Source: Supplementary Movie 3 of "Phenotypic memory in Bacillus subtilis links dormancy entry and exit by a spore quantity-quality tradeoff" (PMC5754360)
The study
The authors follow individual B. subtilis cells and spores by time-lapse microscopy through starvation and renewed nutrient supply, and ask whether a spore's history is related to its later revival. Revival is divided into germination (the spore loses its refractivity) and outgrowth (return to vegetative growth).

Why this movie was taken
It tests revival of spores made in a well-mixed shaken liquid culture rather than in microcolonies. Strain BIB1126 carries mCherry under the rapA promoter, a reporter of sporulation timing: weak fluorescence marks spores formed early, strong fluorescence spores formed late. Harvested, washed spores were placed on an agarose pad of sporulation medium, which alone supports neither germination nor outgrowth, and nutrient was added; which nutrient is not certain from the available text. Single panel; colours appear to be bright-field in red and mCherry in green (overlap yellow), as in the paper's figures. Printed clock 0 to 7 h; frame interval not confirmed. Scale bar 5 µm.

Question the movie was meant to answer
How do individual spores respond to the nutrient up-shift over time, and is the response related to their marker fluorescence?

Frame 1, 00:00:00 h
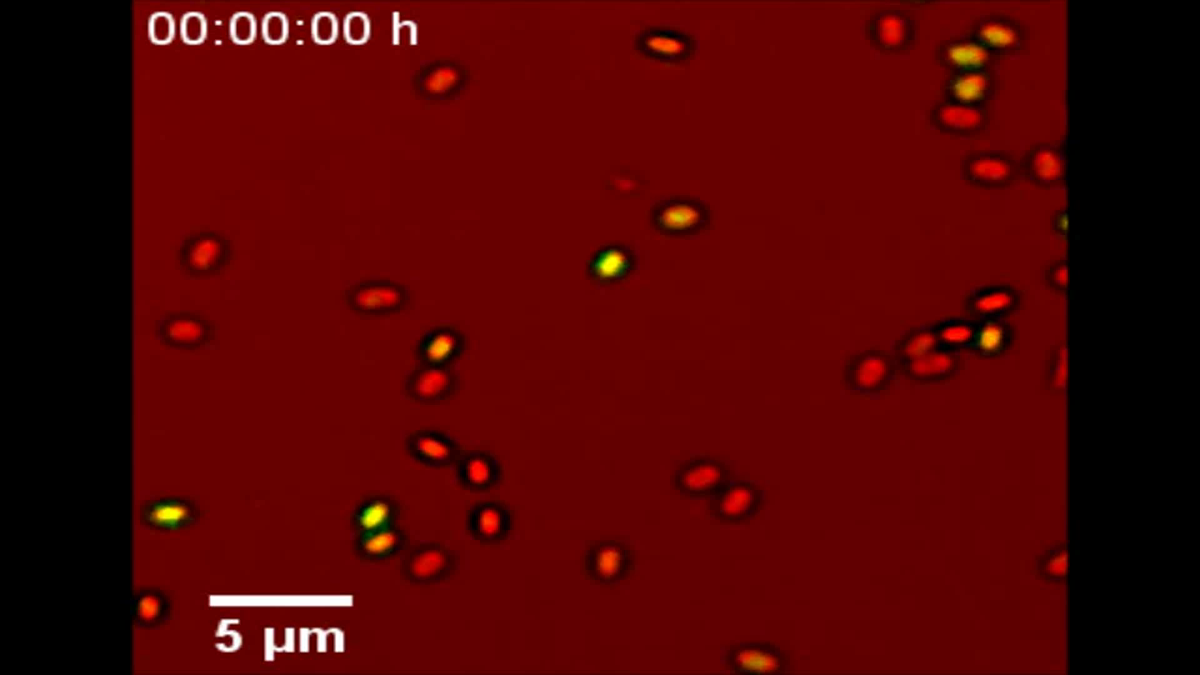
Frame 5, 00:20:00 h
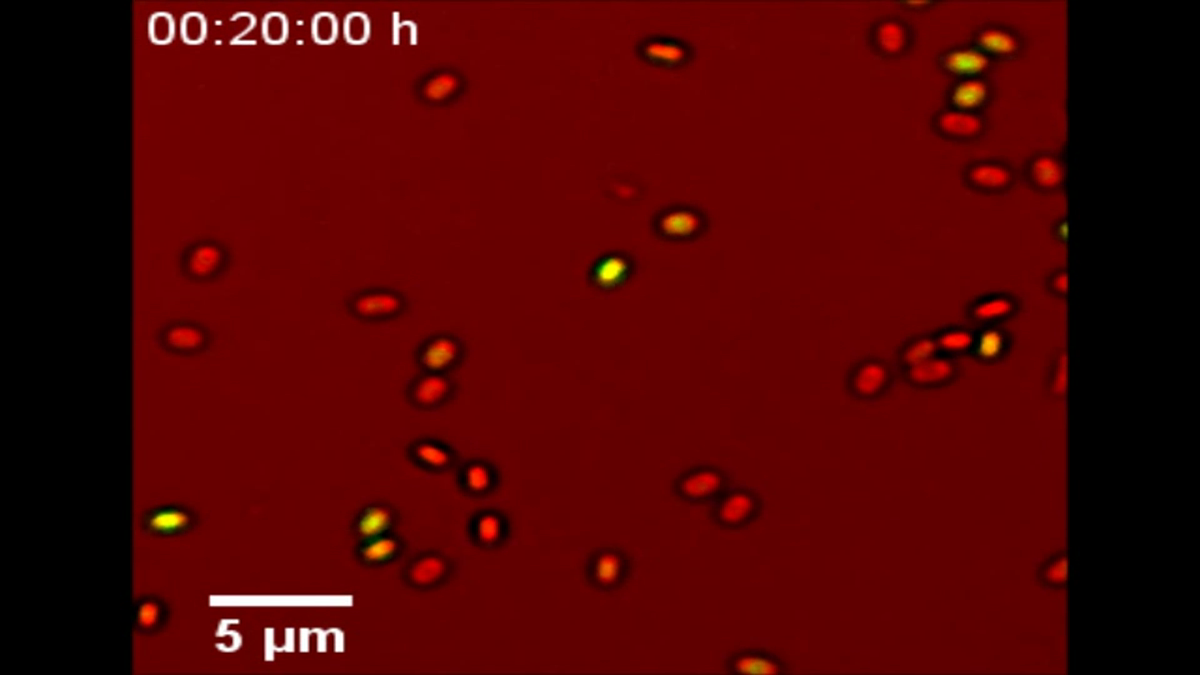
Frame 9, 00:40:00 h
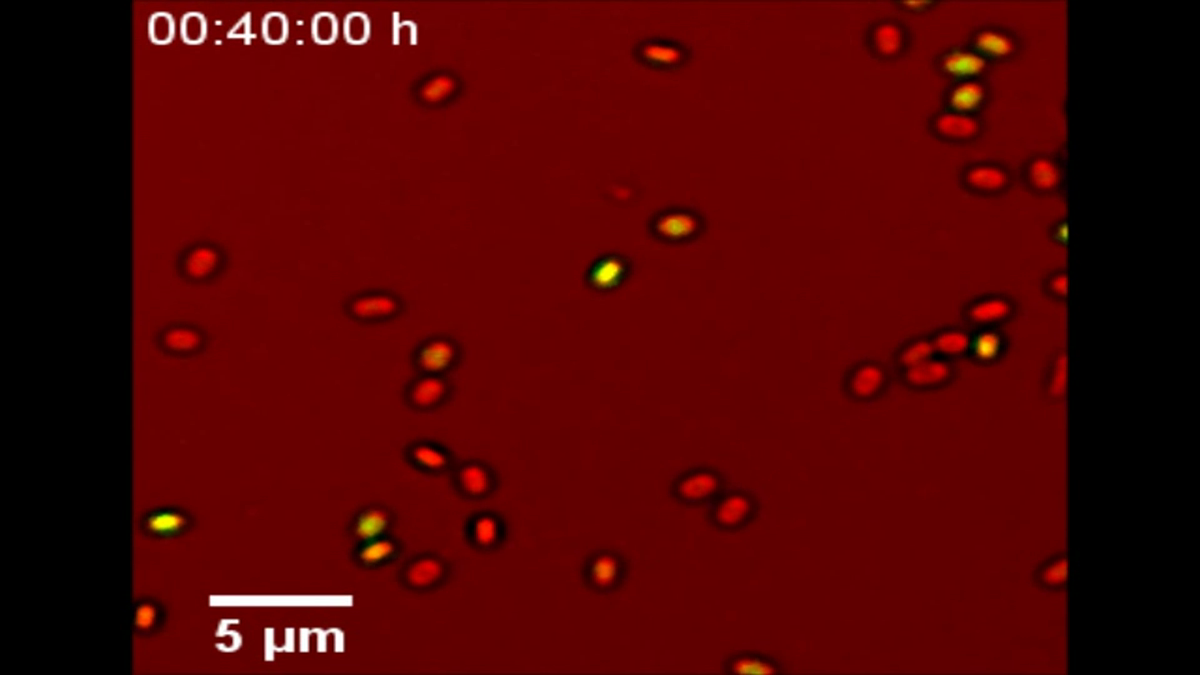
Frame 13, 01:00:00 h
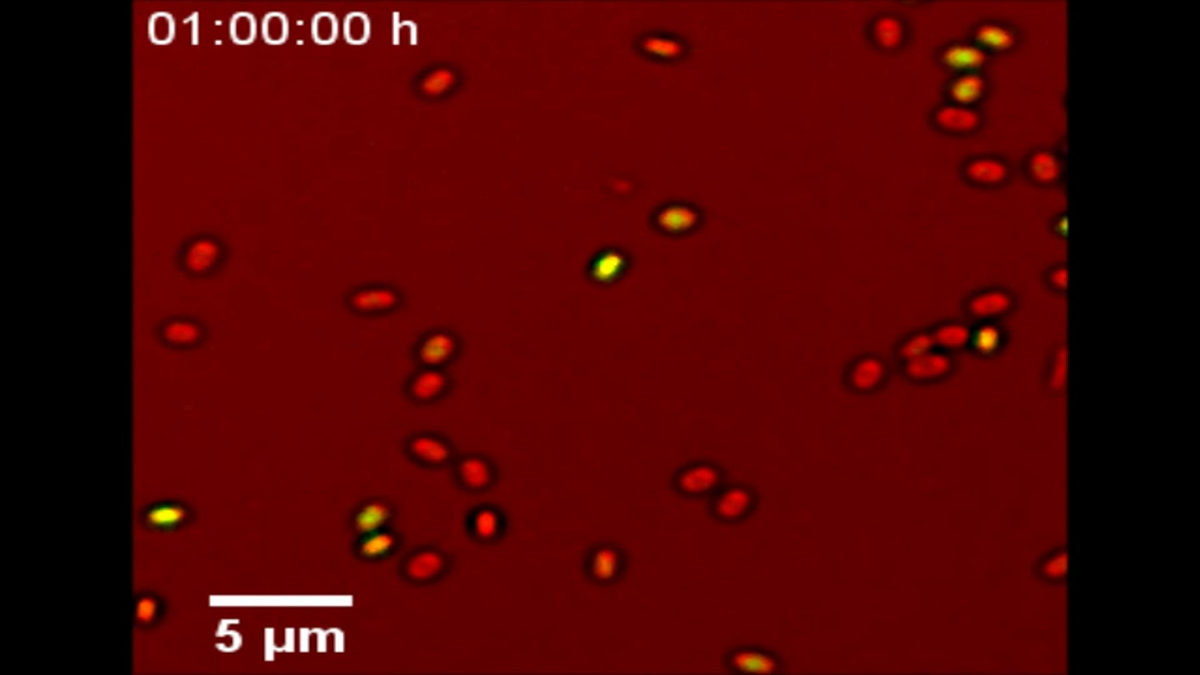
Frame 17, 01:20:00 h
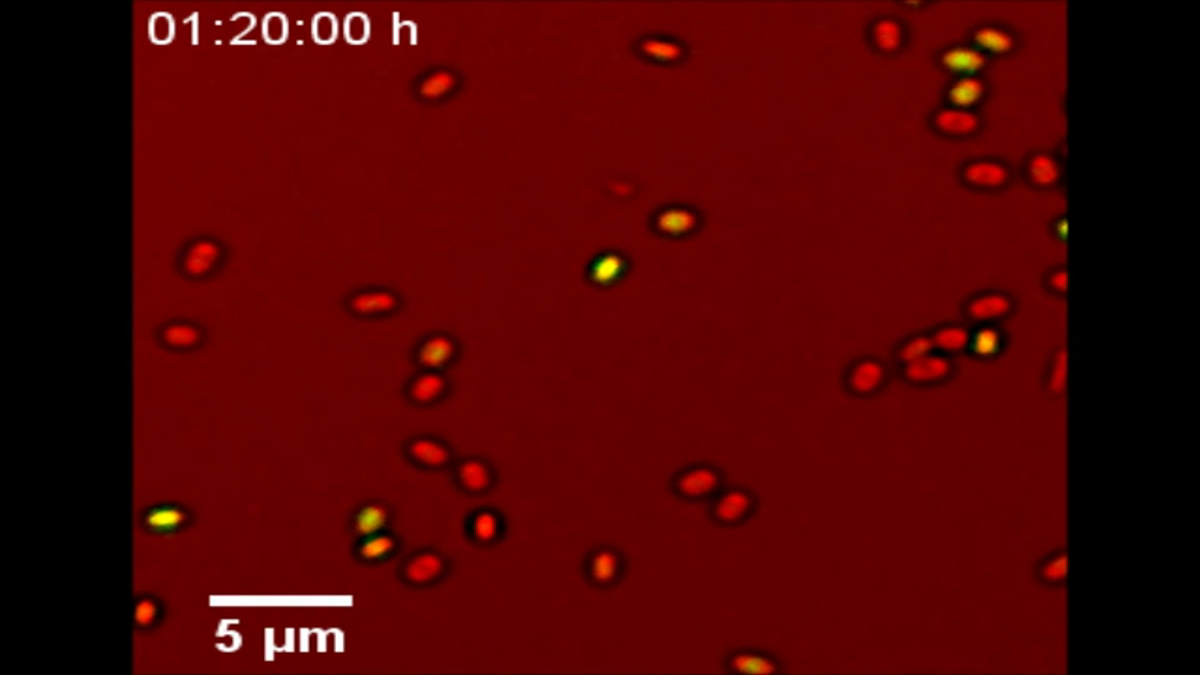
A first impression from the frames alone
Outgrowth comes only from spores already dull at clock zero; spores seen germinating never elongate. Frames: every founder and the late hatcher are already dull in frame 1. The ten or so spores that visibly lose refractility later stay ovals, including five weakly labelled ones germinated by 01:40 with more than five hours left. Founders began stretching between about 01:20 and 02:00, with one late at about 04:00. A head start of an hour or two does not easily explain a complete split among similarly labelled spores. Inference: germination may be uncoupled from outgrowth capacity, so that spores committing early are a distinct class with more stored RNA, enzymes or nutrient reserves. Alternatively, outgrowth may need something available only early. The paper frames the marker as the predictor; here prior germination state appears at least as informative.

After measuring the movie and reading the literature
Regrowing spores woke early here, not everywhere
In this movie all 8 bacterial spores that regrew had already begun waking in the first picture, but in another movie of the study 1 of 7 regrowing spores woke only about two hours later, so early waking is not required for regrowth.

Bacillus subtilis spores revive in two steps: they lose refractility (germination), then crack their coat and grow (outgrowth). The first reader saw that every spore growing out here was already dull in the first frame, and proposed that early germinators are a distinct class.

Tests that failed or are missing come first. The same per-spore test in Movie 2 (same strain and nutrient, pad-made spores) shows no link among non-fluorescent spores: 6 of 16 dull in the first post-nutrient frame outgrew, against 1 of 4 still refractile (P = 1.0; low power). The main movie has no frame before nutrient, no raw fluorescence and no viability test, so the cause is untested.

The pattern itself is real in this one field. There are 22 distinct images 20 min apart. Of 35 tracked spores, 21-22 are dull at clock zero, and 8 of 8 outgrowers come from these. About ten go dull later; none elongates, including five weakly labelled ones germinated by 100 min. Among weak spores this is 8 of 14 against 0 of 5, P = 0.045. Adding Movie 2, P = 0.067.

Being dull early is not sufficient: 13 of 21 such spores never grow, and the mCherry marker tells growers from the rest (AUC 1.00, or 0.97 before elongation). Yet the marker does not explain the late germinators: once dull they are as dim as growers, and at matched marker 8 of 10 against 0 of 4 outgrew (post hoc P = 0.015). The colours are display-scaled and soft at this low end.

Nor is it necessary, at least for pad-made spores. In Movie 2, 1 of 7 circled outgrowers stayed refractile for five more frames, went dull at 95:00, then swelled, elongated and divided. Fig. 4b shows an outgrower still dormant after a weak 2 h stimulus.

The paper gives the ordinary explanation: early-formed spores germinate about twice as fast and outgrow better on L-alanine (Fig. 6; Supplementary Fig. 3). The authors also noted that many spores have germinated by the first post-upshift frame. Slow outgrowth may add to the split: spore 28 took about six hours to hatch, the late Movie 2 spore seven to nine after going dull, and this movie ends at seven.

What is left is a small question: does each weak spore's germination time predict its outgrowth? It needs hundreds of spores, frames every minute from before nutrient, raw mCherry values and at least 12 h.

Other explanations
Rivals overlap, so the figures do not sum with the main one.
1. Elapsed time as the main cause: 10%. For: spore 28 needed about 6 h; the paper scores revival at 8 h; the Movie 2 late germinator took about 7-9 h after going dull. Against: 7 of 8 founders ruptured by about 240 min and the five weak late germinators had 320-380 min left.
2. Germination speed predicts outgrowth beyond the marker: 15%. For: matched comparison here, 8 of 10 vs 0 of 4. Against: Movie 2 6 of 16 vs 1 of 4, P = 1.0, and the late Movie 2 outgrower. Stored RNA or enzymes as the cause is untested.
3. Something available only early: 5%. Against: Movie 2 exception; spores stalled 2 h as germinated outgrow after a second L-alanine dose.
4. Spores germinated before nutrient are a special class: 5%. Against: the circled Movie 2 outgrowers look refractile just before nutrient (brightness measured for the ones tracked). Different preparation (pad, not flask), so not excluded here.
5. Focus or display artefact: under 3%. Refractility is lost sharply, spore by spore, at different times in one field.

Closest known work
Nearest: PMC5754360 (source, opened). Same: L-alanine revival, fast germination and outgrowth both go with early spores. Differs: no test of germination time per spore against outgrowth in what I read. Left as new: only that small per-spore comparison, not reproduced in Movie 2. PMC3607599 (opened, passages): single-spore timing in B. subtilis with AGFK; germination start 63 +/- 56 min (n = 171), outgrowth time 254 +/- 34 min (n = 72); no per-spore correlation in the passages read. PMC7407067 (opened by keyword only): MalS and maturation; nothing on this link in the hits. PMC3994143 and PMC12713371 (openings only, not opened): superdormant spores; sporulation time and germination.

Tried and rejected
Repeated frames: each image is held four times, timing intact. Drift: registered. 'Late germinators are simply more strongly labelled': true of frame 1, but most of the difference goes once refractility is lost, so dropped for the five weak ones. Movie 5: clock jumps 89:40 to 92:00 across the nutrient step, too coarse. Movie 1: clock jumps 90:40 to 92:00 and circled spores overlap, no full count. A first Movie 2 count failed with a code error and was rerun. Movie 2 caveat: circles hide some spores in the software count, so spores 62, 63 and 69 were scored by eye.

